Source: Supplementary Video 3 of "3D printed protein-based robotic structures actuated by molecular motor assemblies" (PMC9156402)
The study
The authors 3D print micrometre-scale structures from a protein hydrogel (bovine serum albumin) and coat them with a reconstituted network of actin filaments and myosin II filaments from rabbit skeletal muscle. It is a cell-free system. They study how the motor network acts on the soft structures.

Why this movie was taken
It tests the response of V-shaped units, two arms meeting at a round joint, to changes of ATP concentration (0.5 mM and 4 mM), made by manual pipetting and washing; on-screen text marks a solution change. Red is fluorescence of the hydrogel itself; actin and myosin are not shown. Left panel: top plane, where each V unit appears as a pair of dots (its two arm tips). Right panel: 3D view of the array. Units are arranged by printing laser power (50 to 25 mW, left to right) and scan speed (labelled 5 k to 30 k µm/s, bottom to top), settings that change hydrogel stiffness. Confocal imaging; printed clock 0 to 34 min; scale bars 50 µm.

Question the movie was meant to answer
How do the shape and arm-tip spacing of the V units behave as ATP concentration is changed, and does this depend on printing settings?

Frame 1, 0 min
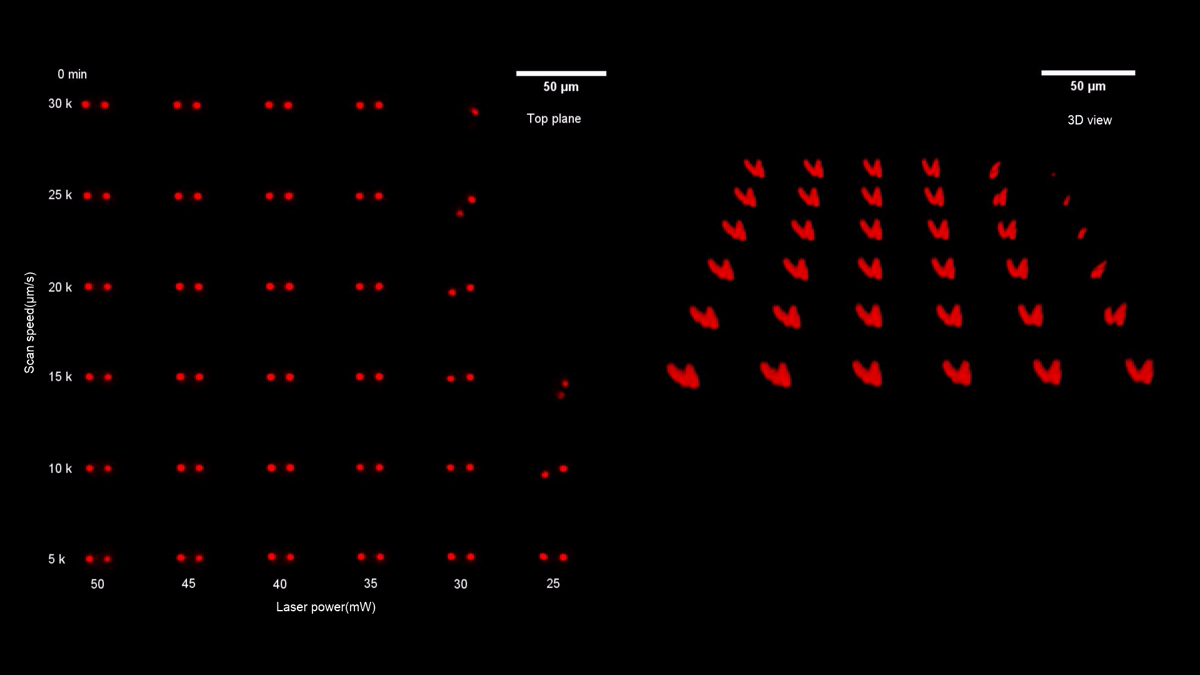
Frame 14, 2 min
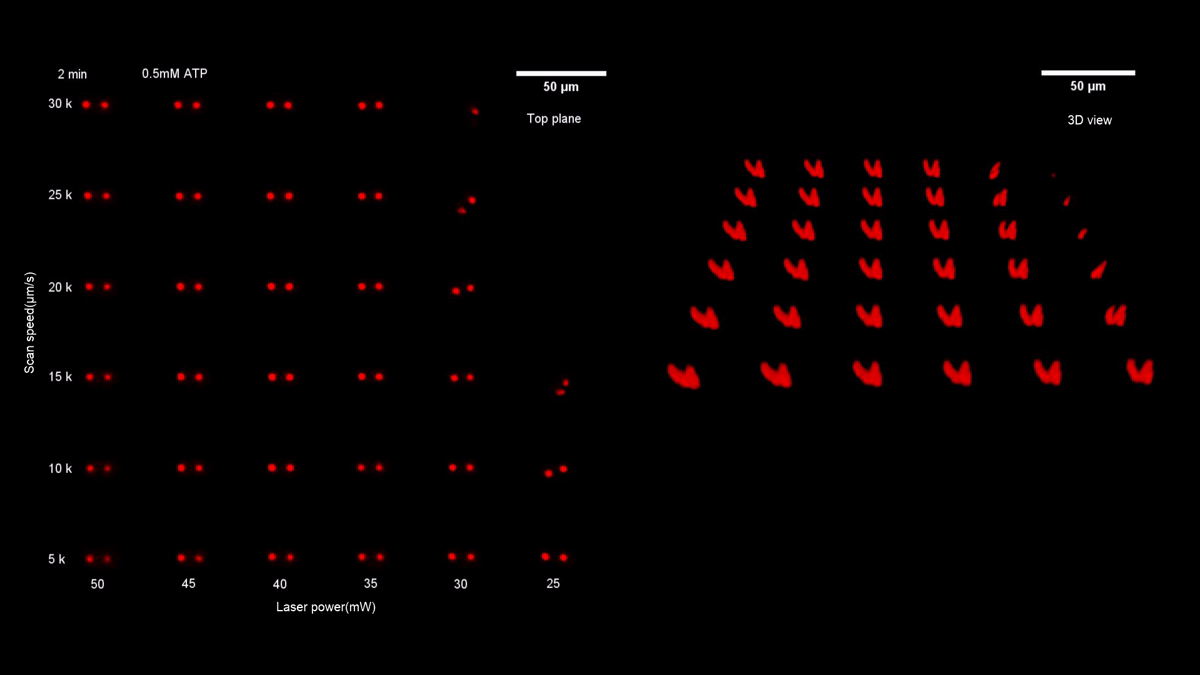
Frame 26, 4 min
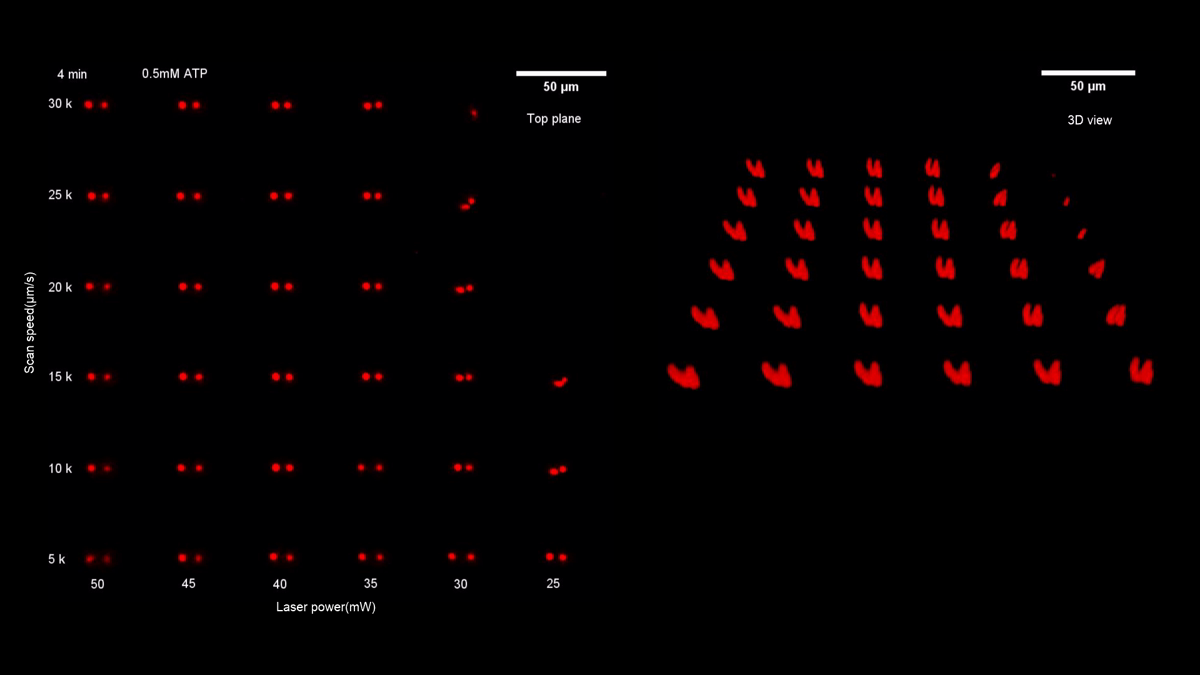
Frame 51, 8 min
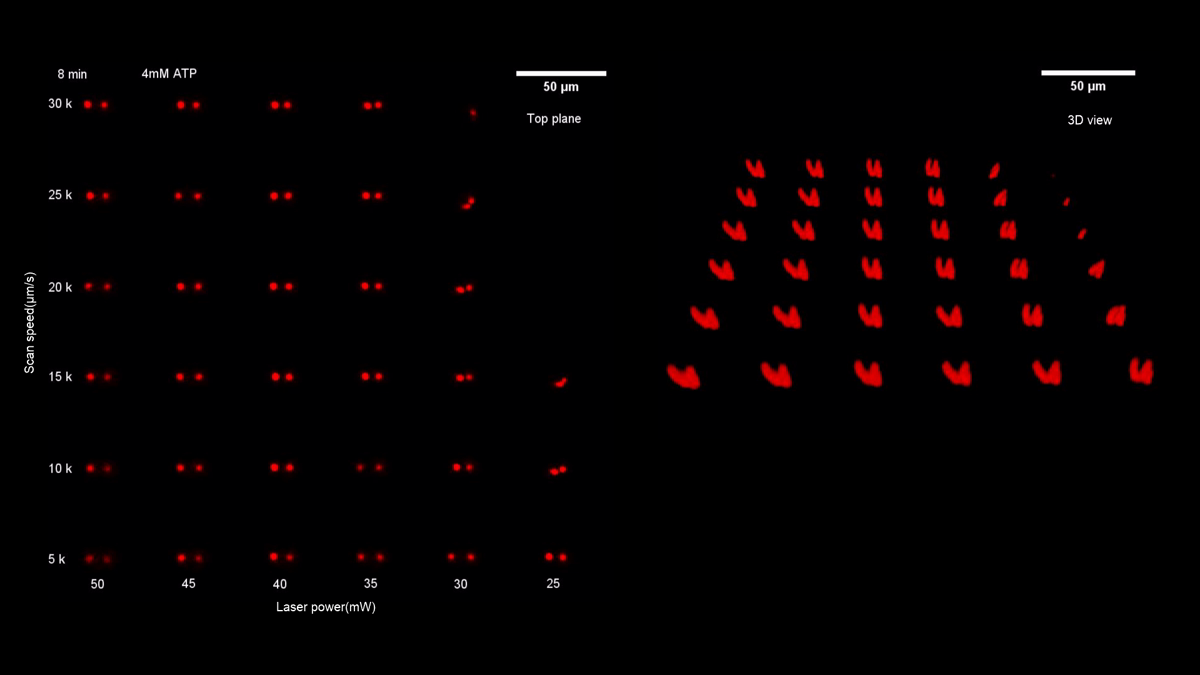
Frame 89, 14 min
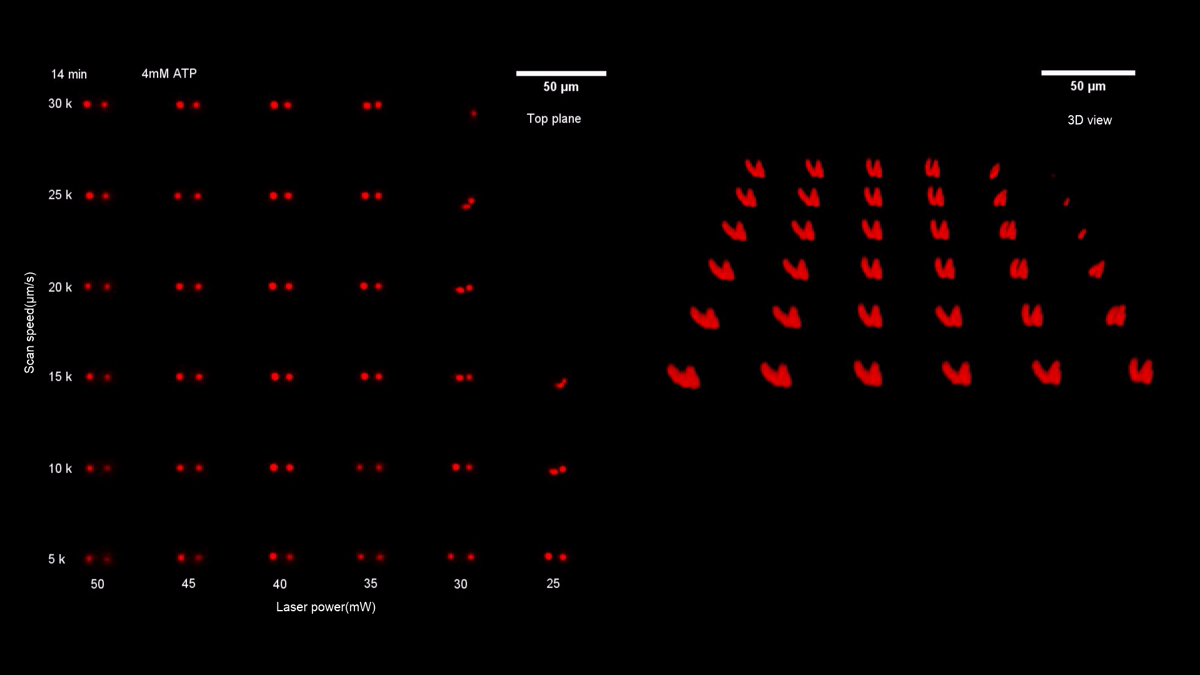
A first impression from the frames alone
One arm, always on the same side, does nearly all the bending. Seen: at 40 mW, 15 k and 35 mW, 20 k the left tip swings inward by 6 min while the right tip hardly moves; the same arm swings back in 4 mM ATP and re-bends after the wash. The notes give a median of nearly 4 µm against 0.5 µm. The V is nominally symmetric, so a consistent sidedness over units of different stiffness is unexplained. Inferred: print order or scan direction could leave one arm softer or its joint thinner, the coat could have been laid down with a direction, or registration to the right tip could exaggerate the contrast.

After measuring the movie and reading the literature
The left arm moves; the right is propped
In all 23 printed V shapes that had closed by 6 minutes the left arm moved further than the right, which is expected because the paper's design for this unit props the right arm on a post.

What could not be tested comes first: no movie opened contains a mirrored or unsupported V, so the cause of the sidedness is inferred from the design, not shown by experiment.

The observation is right. In 23 of 23 units that had closed by 6 min, the left tip moved further than the right: medians 3.8 and 0.5 µm. The left arm made 86% of the closure, from 69 to 94%. In 4 mM ATP both tips relaxed outward in 22 of 23. After the wash the left tip moved in again in 22 of 23; the right showed no consistent second bend. These are counts from one array and 18 time points.

It is not an image artefact. The tips approach each other, which sliding cannot do, and in the 3D panel the outer right edge of 33 of 33 units stays within 2 px, about 1 µm.

The puzzle came from assuming a symmetric unit. Supplementary Fig. 2c, the drawing for this unit, has a post against the lower right arm and nothing under the left. Fig. 3c shows the post and arrows over the left side. For the related sharp-joint hinge the text names a free arm and a fixed arm, and the simulation fixes the right arm. A free arm swinging to a propped arm is the intended behaviour.

Other movies agree, with limits. In Video 2, one unit could be measured: left about 74%. In Videos 4 and 7 the propped tip moved 0.3 to 0.4 µm before it was obscured.

Several measurements went against a neat story. The right arm bends inward in 23 of 23 units, and takes up to 31% in one stiff unit. The trend with laser power is not significant (p 0.08). The 8 units open at 6 min were not inert: two had closed by more than 1 µm at 4 min and sprung back. By 18 min all 8 left tips sat 0.26 to 0.68 µm outside their start; coat rupture is possible, but the dots also dimmed.

Print order and coat direction remain untested. A fixed print order would also give one side throughout, so consistency does not exclude it; the post is simply drawn and sufficient.

The nearest known work is the source paper itself, PMC9156402. Only the numerical split between arms is new, and it adds little.

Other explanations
1) Print order or scan direction makes one arm softer: about 3% as main cause. Untested (no mirrored units, no per-arm stiffness). The same side moves in 23 of 23 across settings, but a fixed print order would predict that too; what favours the post is that it is drawn and sufficient. 2) Directional coat: about 1%; untested, coat not shown in this movie. 3) Registration or whole-unit translation: under 1%. Tips approach each other in 23 of 23; right edges are stable in 33 of 33; tips of the 8 units open at 6 min are within 0.44 µm of start at that time, though not at 4 min. 4) Focus or bleaching: under 1%. In the two named units the left dot keeps 96 to 104% of its brightness; the right dot falls as low as 77%, so its position is a little less certain.

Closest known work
PMC9156402 (source, opened): same units and same sidedness, with the post drawn; only the per-arm numbers are left as new. PMC8117231 (review, opened at passages): anchored hydrogel and cell-powered cantilevers; shares the general mechanics, differs in having no reconstituted actomyosin or V unit. Three searches listed nothing closer; other hits not opened.

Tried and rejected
Drift/registration and unit translation: rejected with in-field tips at 6 min and with right edges in the 3D panel (33 of 33 within 2 px). Repeated frames: 18 time points, not 225 samples. Share against closure (rho 0.34, p 0.11) and laser power (rho -0.38, p 0.08): no significant trend in 23 units. Joint tracking against substrate marks, per-arm stiffness and coat imaging: not possible here. Withdrawn from the first draft: that the 8 reference units did not move (two closed transiently), that the named left dots never fell below 97% (it is 96%), and that the pattern was measured in three movies.

